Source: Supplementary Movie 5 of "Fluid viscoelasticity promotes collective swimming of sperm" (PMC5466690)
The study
The authors put fresh bull sperm into a shallow microfluidic chamber (120 µm deep, 38.5 °C) filled with standard medium, a viscous Newtonian fluid or a viscoelastic polymer solution, film the sperm near a flat PDMS surface, and compare how they swim alone and near each other.

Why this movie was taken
It is one of three close-ups of individual sperm, one per fluid. Here the fluid is the viscous, non-elastic one: standard medium with 3% polyvinylpyrrolidone (PVP, 360 kDa), about 36 times more viscous than standard medium. Label-free phase contrast, 10X objective, greyscale, single small panel. A bovine sperm has a paddle-shaped head (about 10 µm long, 5 µm wide, 1 µm thick) and one flagellum 50–60 µm long. In these images the broad face of the head looks dark and its narrow edge bright. The paper's recordings were made at either 17.8–19.55 or 180–190 frames per second; which rate applies here is not stated. No clock or scale bar is visible in the two frames checked.

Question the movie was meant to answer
How do the head and flagellum of a single sperm move as it swims in a viscous fluid without elasticity?

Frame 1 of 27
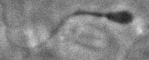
A bull sperm drives itself with a single flagellum, in which dynein motors slide the axoneme's microtubule doublets against one another using ATP. Structural links turn that sliding into bends, which normally travel from the neck toward the tip. Mitochondria wrap the midpiece, and outer dense fibres stiffen the tail. At this scale inertia is negligible, so the cell advances only while the moving bends push on the fluid, and the head must turn to balance the forces and torques from the tail. The PVP medium, about 36 times more viscous than standard but without elastic recoil, tests how drag alone reshapes the beat and whether the head still rolls.

Here the sperm presents its broad face to the viewer, since the paddle-shaped head is dark throughout. The flagellum leaves the neck nearly straight, in line with the head, then bends sharply, by nearly 60 degrees, a little more than one head length back, probably near the end of the midpiece. Beyond the bend it grows steadily fainter but can be followed into an opposite bend more than three head lengths from the neck. Most of the tail therefore lies near the focal plane, and the fading fits its taper. The curvature suggests an active beat, but a single frame cannot show bend propagation, swimming or rolling.

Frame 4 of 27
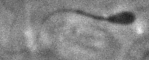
The flagellum is beating actively: its bend travels away from the head while a bend of opposite sense develops near the neck. Dynein activity probably alternates between opposing sides of the axoneme, so that each new bend follows the last down the tail. The first bend moves tailward and broadens over successive frames, passing the thick, dark segment that is probably the midpiece. That segment stays only gently curved, consistent with stiffening by mitochondria and outer dense fibres.

As the tail reshapes, the neck swings sideways and the head yaws back by roughly 10 degrees, as expected if drag on the head balances the tail's forces and torques. The cell also moves forward by about a tenth of a head length past stationary background features. With the frame rate unstated, neither beat frequency nor speed can be given.

The head stays uniformly dark, so it has turned within the image plane without visibly rolling. This covers only part of a beat, so later rolling remains possible.

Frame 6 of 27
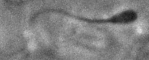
The sperm now carries two strong opposing bends along the proximal half of its tail, because the reverse bend that began at the neck has travelled into the midpiece while the first bend moved farther down. Both shift steadily tailward, the first by about half a head length, giving this part of the flagellum an S shape. Dynein activity has probably switched sides at the base while the older bend continues distally. The midpiece curves only gently, again consistent with its stiffness.

The opposing bends lie roughly two head lengths apart along the tail, which implies a full wave of about four. Whether the viscous fluid has shortened or lengthened it cannot be told without a sperm in standard medium.

The head yaws about another 7 degrees the same way as the neck swings sideways, and the cell advances by less than a tenth of a head length. Bends thus move back several times faster than the cell advances, as expected for drag-based propulsion. The distal tail is faint but continues through a steep segment into a third bend, so most of the flagellum is beating near the image plane, and the dark head still shows no roll.

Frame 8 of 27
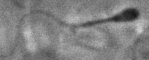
The reverse bend has now left the midpiece and entered the more flexible principal piece. It has moved tailward by a little over half a head length and curves just beyond the thick, dark segment. Behind it, the midpiece has straightened and swung nearly into line with the head. Sliding on opposite sides of the axoneme is probably close to balanced there, between one basal bend and the next, though no new bend is yet clear at the neck.

The older bend has travelled about half a head length farther and now turns the tail through more than 100 degrees, so that the distal tail runs steeply sideways beyond it. Most of the flagellum can be traced, and its curvature is stronger distally than in the midpiece. The principal piece grows fainter gradually along its length, as a tapering tail would.

The head advances by less than a tenth of its length. Its yaw has nearly stopped, consistent with the beat nearing a turning point, and its broad dark face still shows no roll. Thin moving lines also enter at the edges of the field, one behind this tail and one beside the head. They are probably flagella of neighbouring sperm, so this cell is not swimming entirely alone.

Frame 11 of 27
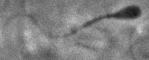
The axoneme has started its next bend at the neck, with the same sense as the first bend, so one full cycle of side-switching is nearly complete. The midpiece, almost straight before, now arches and slopes away from the head, still as a shallow curve, as expected for its stiff sheath. Dynein on the side that drove the first bend is probably dominant again at the base.

The reverse bend has moved roughly three-quarters of a head length farther down the principal piece, and the older bend continues toward the tip, though it is faint. The tail thus carries three alternating bends at once. The new bend must still travel about a head length to reach the place where the first bend began, so a beat probably lasts about 14 to 15 frames. Another thin line crosses the older bend from the side; it arrived from outside the field, so it is probably a neighbour's flagellum and not a branch of this tail.

The neck swings sideways and carries the head with it, while the head turns only a few degrees and advances under a tenth of its length. It remains dark, without visible roll. The dark spot behind the midpiece stays fixed while the tail sweeps over it, so it is probably background rather than a cytoplasmic droplet.

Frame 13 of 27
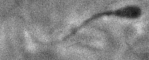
The flagellum is strengthening its new basal bend and sending it down the midpiece. The proximal tail now turns through roughly 40 degrees, about half as much again as before, so even the stiff midpiece bends substantially when curvature builds over its length. Dynein on the side that started this bend probably still dominates, with sliding accumulating until the opposing side takes over.

The reverse bend moves more than half a head length farther along the principal piece and deepens to about 100 degrees, more than twice the bend now in the midpiece. The oldest bend nears the tip and is faint against the bright background patch, but it keeps its arch, so the wave has not died out there.

The neck swings sideways while the head yaws about 7 degrees around its almost stationary front, bringing neck and head back into line. The posture at the start has not yet returned: the new bend still lies about half a head length short of where the first bend began, so the beat has a few frames to run. The cell makes little net advance, and its head stays dark without visible roll.

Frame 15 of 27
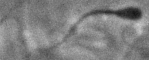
The flagellum is passing its new bend toward the rear of the midpiece. The bend moves nearly half a head length tailward and turns the tail through roughly 50 degrees, while the midpiece ahead of it straightens nearly into line with the head. Sliding is probably returning to balance at the base as the bend approaches the more flexible region. No opposing basal bend is clear yet.

The posture is close to the starting one, but the bend still lies about a quarter of a head length short of where the first bend began. A beat therefore takes about 15 frames. That would mean about 12 beats per second at the paper's faster recording rate, or 1.2 at the slower. The faster seems more plausible, because bull sperm slithering along a surface in raw semen have a beat cross frequency of about 17.5 per second (PMC4667638).

The reverse bend shifts only slightly farther tailward but deepens to about 140 degrees, so the distal tail beyond it turns steeply back. The line joining it there from the side is probably the neighbour's flagellum. The head yaws about 5 degrees, advances less than a tenth of its length and stays dark, so nearly a complete beat has now passed without visible roll.

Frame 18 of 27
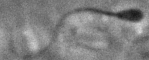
The flagellum has begun its second cycle: a reverse bend is developing at the neck while the preceding bend, now in the principal piece, travels about three-quarters of a head length tailward. Dynein dominance at the base has probably switched sides again. The same shape appeared about 15 frames ago, which supports that beat length.

The travelling bend also widens its angle, turning the tail through roughly 80 to 90 degrees compared with about 50 before. Its tightest curvature does not rise; instead the bend spreads over a longer stretch of tail as it leaves the stiff midpiece, so the total angle grows. The older reverse bend moves more than half a head length farther, leaving a steep segment between the two that sweeps sideways. The tail can be followed round that bend and up its far side for nearly six head lengths, close to its whole expected length, so nearly all of it is beating near the image plane.

The neck swings sideways by about a tenth of a head length, with only slight yaw and advance, and the head shows no visible roll. The tail has swept clear of the fixed dark spot, confirming that it is not part of the cell.

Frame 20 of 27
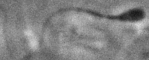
The sperm repeats its earlier beat phase almost exactly: the new reverse bend strengthens through the neck and midpiece while the large bend ahead of it travels more than half a head length tailward. The same S shape, with opposing bends roughly two head lengths apart along the tail, appeared about 15 frames ago. This supports the beat length and suggests a wave of about four head lengths, or roughly 40 µm if the head is 10 µm long.

The older bend keeps widening its angle, now turning the tail through just over 100 degrees, until the segment behind it stands almost across the swimming direction before crossing the bright background patch. In viscous fluid a thin filament resists sideways motion more than lengthwise motion, so such oblique moving segments probably provide much of the thrust.

The neck swings sideways and the head yaws roughly 10 degrees, as in the first cycle. It advances under a tenth of its length and stays dark, so this second cycle also shows no visible roll so far.

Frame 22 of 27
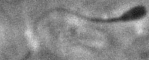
The flagellum is moving its reverse bend through the midpiece, while the larger bend ahead runs down the principal piece. Both travel roughly half a head length in two frames, about seven times farther than the head advances. At that pace a bend would cover about four head lengths in a 15-frame beat, which fits the wavelength estimated from the bend spacing.

The reverse bend is spread across the thick, dark midpiece as a shallow curve, and the tail turns up more clearly where this segment thins. The stiff sheath probably distributes curvature here, as in the first cycle. The steep tail beyond the larger bend passes over the bright background patch, where it cannot be traced reliably, so it is unclear whether that bend is still deepening or has begun to relax.

As the midpiece sweeps sideways, the head yaws roughly another 10 degrees, as torque balance requires. It has now turned several degrees farther than at the same phase of the first beat, so the cell may be slowly changing course. Its broad face stays dark, so the yaw is still in-plane, without visible roll.

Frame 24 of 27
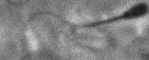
The flagellum is clearing its reverse bend from the midpiece and resetting its base for the next stroke. That bend now lies around the junction with the principal piece, while the midpiece has straightened and swung sideways into line with the head. Sliding is probably near balance along this segment, just before basal dynein dominance switches again. No new bend is clear at the neck yet. The same straightening came about 16 frames earlier, so this phase also repeats.

The older bend travels about another half head length toward the tip. The segment joining the two bends is hard to see against uneven background, but its own contrast is close to that in neighbouring frames and the older bend beyond it remains traceable. The tail has therefore not left the focal plane.

The neck shifts sideways by about a tenth of a head length, while the head barely yaws and advances slightly. Its swing stops about 8 degrees beyond the turning point of the first beat. Its broad face stays dark, without visible roll.

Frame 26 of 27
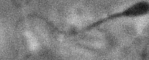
The axoneme has switched sides at its base again, starting another bend of the same sense as the first. The midpiece, straight two frames ago, now leaves the neck almost in line with the head and arches over by 10 to 20 degrees. A similar switch came about 16 frames earlier, so the beat is repeating regularly.

The reverse bend travels more than half a head length down the principal piece, and the older bend moves a little less. The segment joining them is easy to see again, at a gentler slope, so its earlier faintness came from the background and not from the tail. About five head lengths of tail are now traceable. Its newest and oldest bends, which share the same sense, lie nearly four head lengths apart along the tail, a direct check on the estimated wavelength.

The neck shifts sideways slightly, while the head yaws a few degrees and advances under a tenth of its length as its front reaches the edge of the field. It stays dark, without visible roll, so this stretch looks like a largely planar beat.

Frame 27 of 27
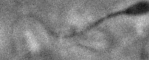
The sperm is building its newest basal bend through the midpiece, which now turns through roughly 20 to 30 degrees, while older bends keep moving tailward. The reverse bend shifts about a quarter of a head length in one frame, matching the earlier pace. The oldest bend moves on as a clear arch, with the tail faintly curving back down beyond it. The wave therefore persists far down the tail, with dynein probably still driving sliding along the principal piece.

The neck swings sideways by just under a tenth of a head length and the head yaws about 3 degrees. The head stays dark, but its front is passing out of the field, so its advance in this last step cannot be measured.

Across about one and two-thirds beats, the sperm passes alternating bends down a largely planar tail while its head rocks without visible roll. PVP drag may be what stops rolling here, since a smaller share of bull sperm roll as viscosity rises (PMC8387022). The nearby surface could also contribute, because bull sperm can swim flat within a micrometre of a surface even in low-viscosity fluid (PMC4667638). This clip alone cannot separate the two.

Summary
A bull sperm swims as dynein slides microtubule doublets in its axoneme, producing bends that push on the fluid. Over 27 frames, bends of alternating sense start near the neck and travel tailward. The midpiece arches, straightens and reverses as each bend passes (frames 1, 8 and 15). Dynein activity probably switches sides to start each bend.

Frame 16 repeats frame 1, and frame 24 repeats frame 8, so a beat lasts 15 to 16 frames and the movie covers about 1.7 beats. That would be about 12 beats per second at the faster recording rate or 1.2 at the slower. The rate is unstated. The faster is much likelier: at the slower rate, the sperm in the paper's standard-medium close-up would swim at only about 13 µm per second, whereas bull sperm in raw semen average about 100 (PMC4667638).

Bends travel nearly 0.3 head lengths (about 3 µm) per frame, with a wavelength of about four head lengths along the tail, roughly 40 µm. The head yaws back and forth through about 20 to 27 degrees as the neck swings. Compared at matching beat phases, the cell advances only about 0.3 to 0.4 head lengths per beat, or roughly 40 µm per second at the faster rate.

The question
In this viscous fluid, the flagellum passes a regular, apparently near-planar wave down nearly its whole length, while the head rocks within the image plane and creeps forward. Frames 1, 8, 16 and 24 show the repeating cycle; frames 17 and 18 trace the most tail. The tail fades gradually toward its tip as it tapers, and does not swing out of focus. The head keeps its broad, dark face to the viewer throughout, so no roll is visible over about 1.7 beats. In the standard-medium close-up, the head turns bright and edge-on at frames 7 and 17, so rolling would have been recognizable here.

The movie answers the question partly. It shows the beat and rocking clearly, but not a stated frame rate or slower rolling. One cell per fluid cannot show that viscosity, rather than the nearby surface, prevents rolling: bull sperm also swim flat against surfaces in low-viscosity fluid (PMC4667638), although rolling becomes rarer as viscosity rises (PMC8387022).

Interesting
1. Bends widen after leaving the midpiece, from roughly 50 to just over 100 degrees (frames 15 to 20), without a rise in their tightest curvature, so each bend occupies more of the tail. Falling stiffness along the tail, or added distal dynein sliding, could explain this. I am fairly sure of the growth, not its cause. Curvature maps at several viscosities, combined with stiffness measurements, could separate these.

2. Bends move roughly ten to thirteen times faster than the cell advances. Much of the beat may therefore move fluid without much net progress. I am fairly sure of the ratio. Comparing calibrated tail tracking with a resistive-force model, at several distances from the surface, would test whether drag explains it.

3. At matching phases (frames 1 and 16, 8 and 24), the cell drifts about 10 degrees off the tail's average axis, and the head's second swing goes about 8 degrees beyond its first. Beat asymmetry could be turning the cell onto a curved path, but slow flow could do the same, including flow from neighbours whose flagella appear to cross behind this tail and beside the head (frames 8 to 18). Confidence is low. Longer tracks with free tracer beads, plus measurement of mean tail curvature, would distinguish them.

